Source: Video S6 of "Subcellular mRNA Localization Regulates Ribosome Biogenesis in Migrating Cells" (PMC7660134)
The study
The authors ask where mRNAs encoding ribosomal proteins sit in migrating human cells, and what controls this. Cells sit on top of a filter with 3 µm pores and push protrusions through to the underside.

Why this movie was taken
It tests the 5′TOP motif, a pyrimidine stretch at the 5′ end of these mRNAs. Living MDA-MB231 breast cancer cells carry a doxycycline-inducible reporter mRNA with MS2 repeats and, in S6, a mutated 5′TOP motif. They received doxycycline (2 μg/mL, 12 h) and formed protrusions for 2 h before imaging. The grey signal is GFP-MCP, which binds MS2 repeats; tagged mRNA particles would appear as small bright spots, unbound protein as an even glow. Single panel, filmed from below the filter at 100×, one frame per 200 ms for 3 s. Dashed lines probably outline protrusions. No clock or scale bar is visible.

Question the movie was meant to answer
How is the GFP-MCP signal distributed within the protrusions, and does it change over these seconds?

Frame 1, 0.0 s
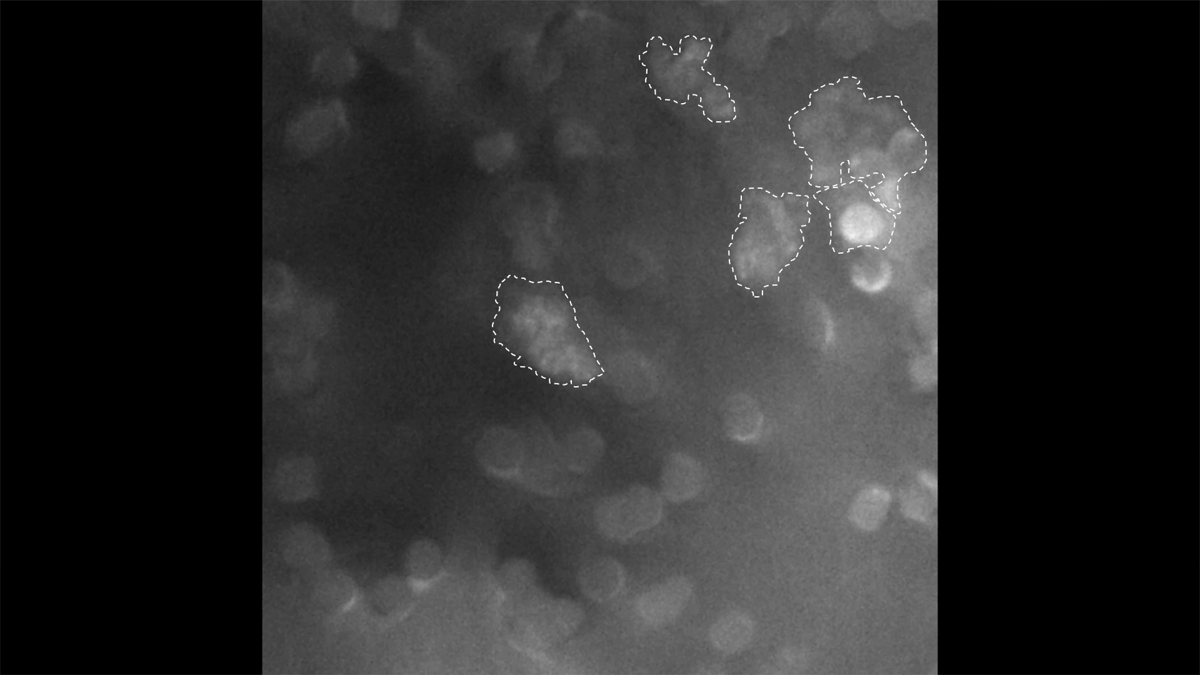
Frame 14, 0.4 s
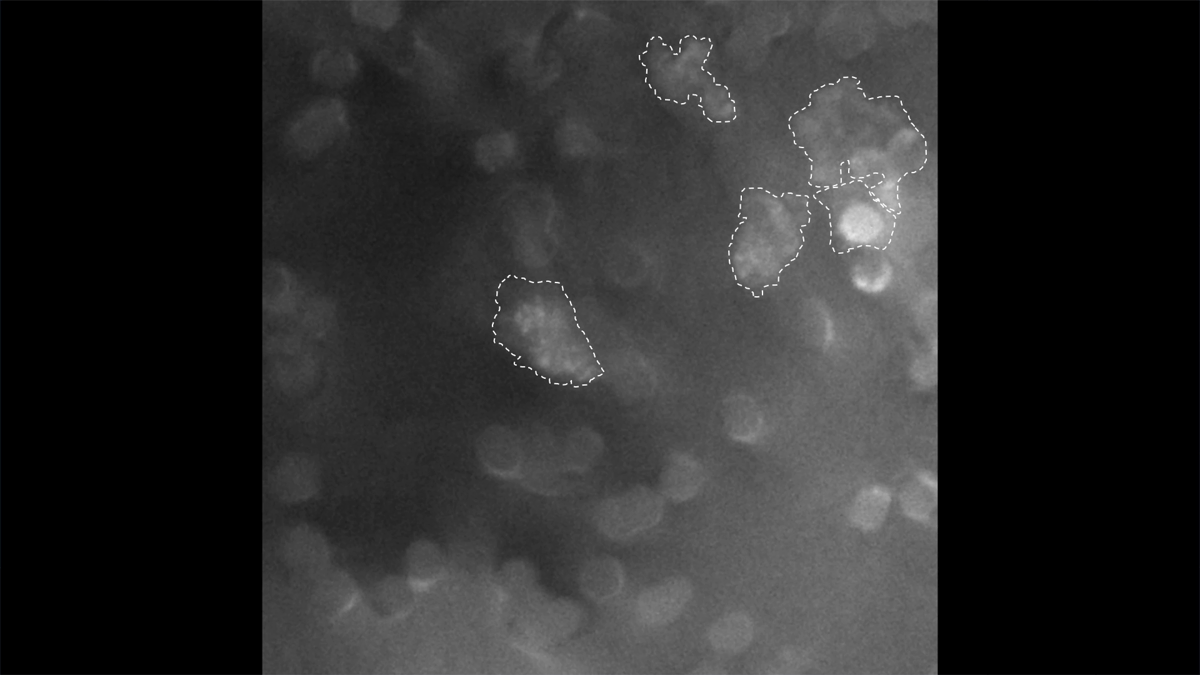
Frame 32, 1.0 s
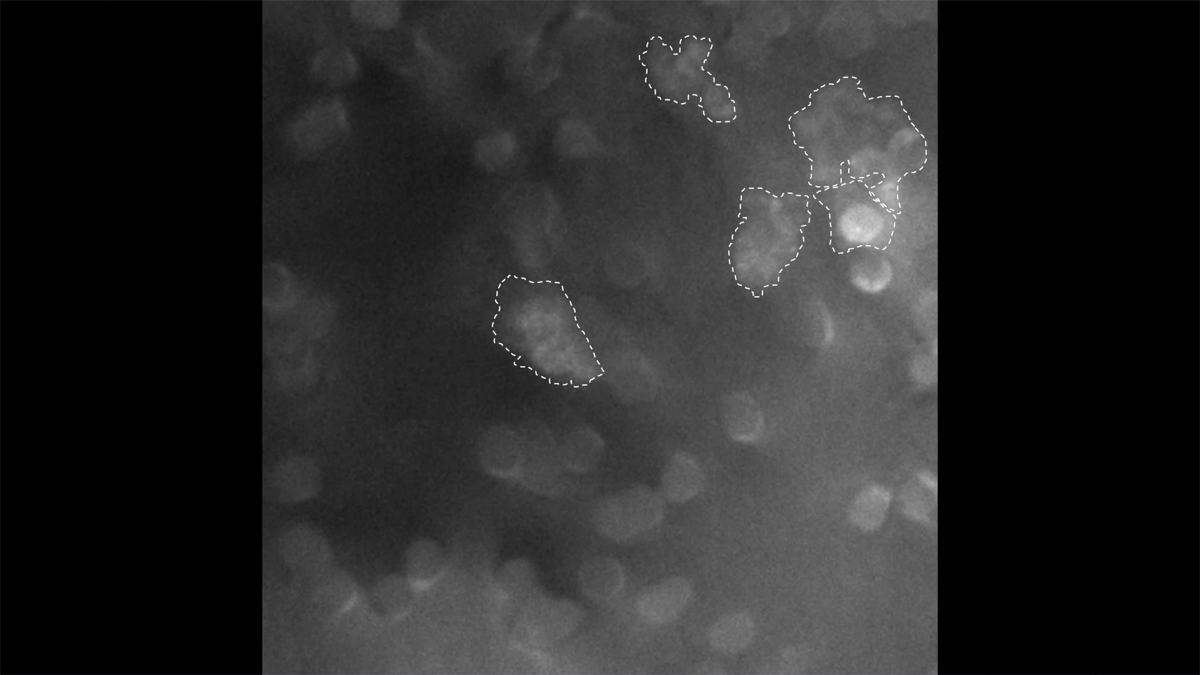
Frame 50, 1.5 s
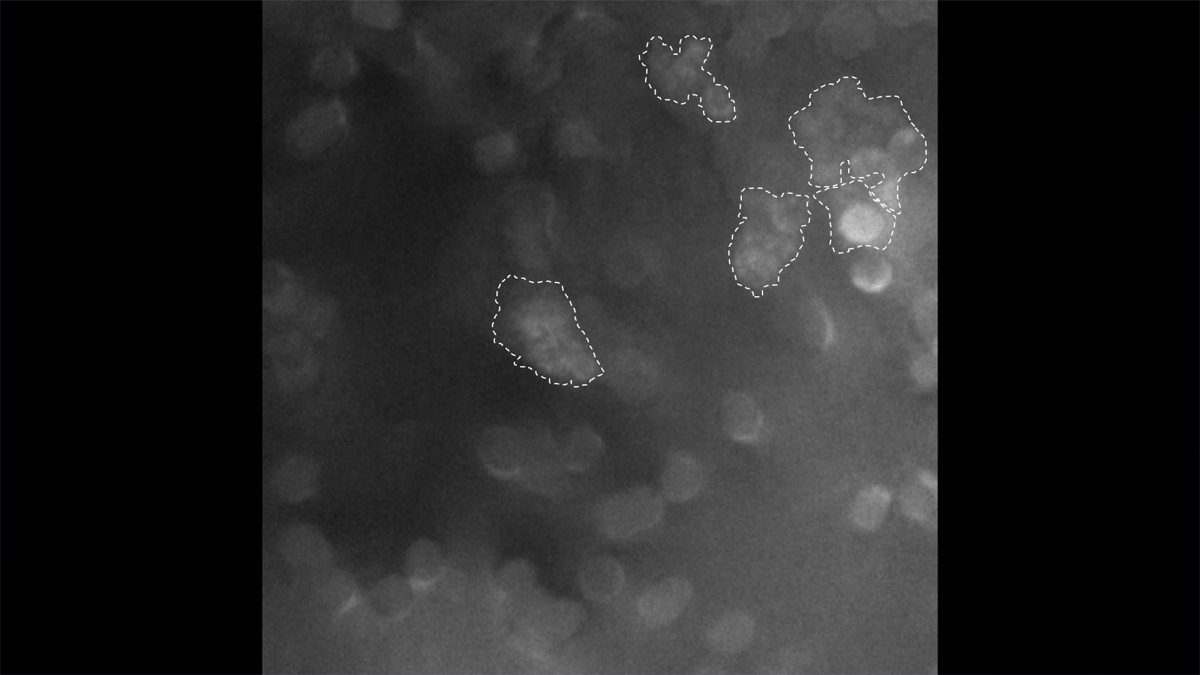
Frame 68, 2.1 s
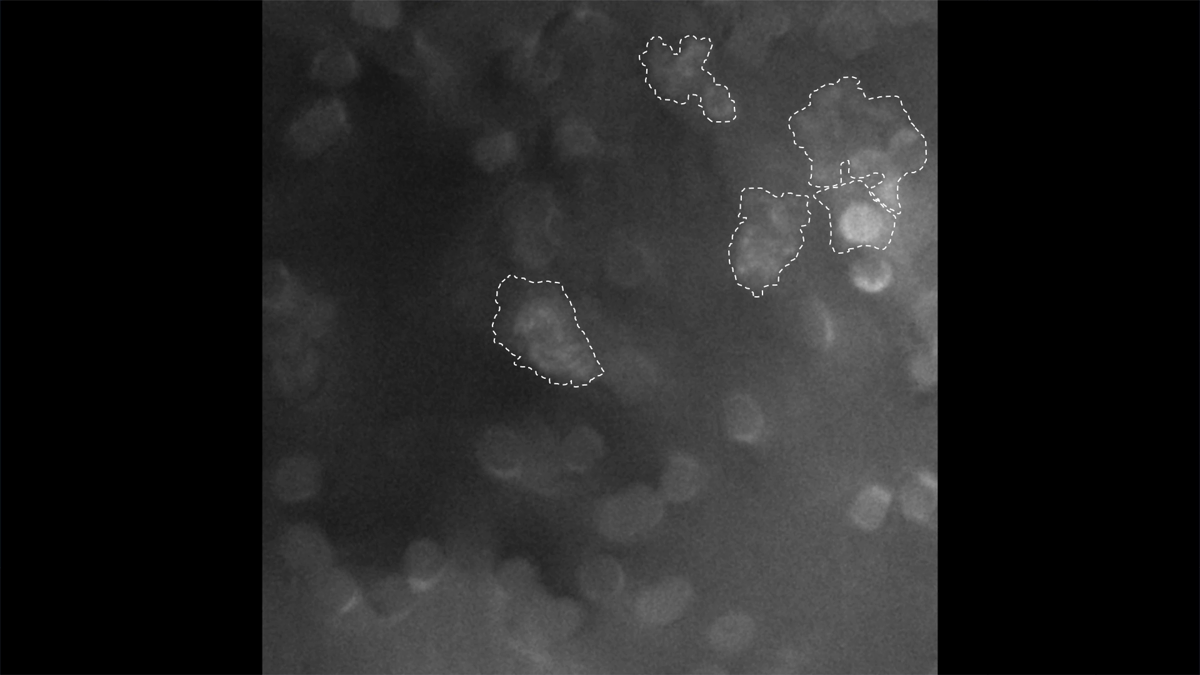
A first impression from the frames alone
Fine grain pattern reshuffles between successive images while the broad pattern persists. Seen: the central protrusion keeps its overall shape and its bright body and mottled tail, while its fine clumps differ from image to image (compare 0.0, 0.4, 1.5, 2.6 and 3.0 s). Established: unbound GFP-MCP spreads too quickly to form grains, and mRNA particles move a few tenths of a micrometre in about 0.2 s. Inference: mobile GFP-MCP-labelled mRNA in crowded cytoplasm, perhaps over a slower component set by thickness, organelles or anchored mRNA. Having a fast and a slow part in one protrusion matters because the study asks how these mRNAs are kept there. No individual particle can be followed.

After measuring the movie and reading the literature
Labelled mRNA grains move within cell protrusions
In three of five outlined cancer-cell protrusions in one movie, bright grains that are most likely tagged messenger RNA rearrange within about 0.4 to 1 second, and nothing measured here shows that any of that RNA is held in place.

Missing tests come first. No protrusion without doxycycline, with GFP-MCP alone, or after puromycin was filmed, and raw or faster images are unavailable. What the grains are in these protrusions, and why they move, is therefore inferred.

What is seen: the central protrusion's fine clumps change between the 16 distinct images while its broad shape stays. Drift is at most 0.2 px. After bleaching correction the changing part is about six times that of an equally bright area nearby, and some is still correlated one image later, which noise cannot give. Across all outlines, 3 of 5 regions show this above every one of 368 background tiles; the upper-right and bright right regions do not exceed the background range. The central pattern turns over by about 0.4 s, but two others are still partly correlated at 0.8 s. There is no single rate.

The movie's identity needs correcting. Fig 3N's WT 5′TOP still is this protrusion, grain for grain, and mmc8 is diffuse as the S6 caption states. Fig S3I/J confirm the order of the earlier movies. This is Video S5. Grains here are the paper's expected result.

The controls agree with mobile labelled mRNA. None of 5 mutant-reporter regions exceeds its background range. Cell bodies with doxycycline give 8.5 and 8.2, without it 0.82 and 0.16. Against it: the uninduced and mutant values are small but some are above zero, there is one movie per condition, brightness differs, and moving membrane could contribute. I put mobile reporter mRNA at about 0.9 for the three positive regions.

The suggested slow, perhaps anchored, component is not supported. A static pattern exists, but its strength overlaps that in mutant protrusions (7.3–19.7 against 3.1–17.8). The wild-type median is somewhat higher, so a small anchored share is not excluded. Simulated free diffusion suggests roughly 0.2–0.5 µm²/s for the central protrusion only, depending on a scale read from the figure.

The source paper shows this protrusion and counts particles per area (25 WT, 28 MUT movies), but I found no analysis of their motion. Nearest is PMC4764586, which tracked β-actin mRNA at the leading edge with 0.4 and 0.1 µm²/s states and corralling near adhesions. What remains new is small: the same ordinary mobility for a 5′TOP reporter in some filter protrusions. Tracking on raw, faster images with an uninduced protrusion would settle it.

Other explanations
(1) Shot noise/compression alone: ~0.02 for the three; an equally bright reference has one sixth of the fluctuation and no decay. (2) Focus jitter/drift: ~0.02; shift ≤0.2 px, neighbouring out-of-focus bodies decay -0.08 [-0.22–0.04]. (3) Moving organelles, voids or membrane folds shaping free GFP-MCP: ~0.06. For: not tested in an uninduced protrusion; the slower change in right-mid and top could include membrane motion; small decay remains above zero without doxycycline and in 3 of 5 MUT regions. Against: those values are far smaller. (4) A detectable anchored mRNA part behind the static pattern: ~0.2; plateaus overlap between WT and MUT. (5) Mutant mRNA in protrusions contrary to the paper: ~0.02, excluded by the Fig 3N match.

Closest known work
Nearest: PMC4764586 (opened): single MS2-tagged β-actin mRNAs tracked at the fibroblast leading edge, states of 0.4 and 0.1 µm²/s, slower and corralled near adhesions. Same question, answered by tracking and drugs; differs in mRNA, cell and no 5′TOP. PMC7660134 (source, opened): same protrusion and particles, counted but motion not analysed. PMC6913125 (opened): labelled mRNA in cytoplasm 0.10 µm²/s. PMC7604621 (opened): RAB13 3′UTR MS2 reporter in endothelial protrusions; location and filopodia, no sub-second mobility in passages read. Left as new: only that a WT 5′TOP reporter in filter protrusions also moves on a sub-second to second scale.

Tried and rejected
Counts of maxima above 5% contrast: 4.3 per 1000 px in the central protrusion and 0.8 in the MUT one, but 6.3 in dim no-dox mmc3, so they count shot noise; dropped. First run of that script returned nothing, rerun smaller. 'Near-complete turnover by 0.4 s' as a general claim: rejected, since right-mid and top last beyond 0.8 s. Faster motion in protrusions than in cell bodies: rejected for the same reason. 'All WT protrusions fluctuate': rejected, 2 of 5 do not exceed background tiles. 'Static part equal in WT and MUT': only overlapping, WT median higher. No-dox decay is small but not zero (0.82, 0.16), and mmc3 is dim. Mutant-reporter reading rejected. Search on 5′TOP single-molecule imaging gave translation/LARP1 papers.

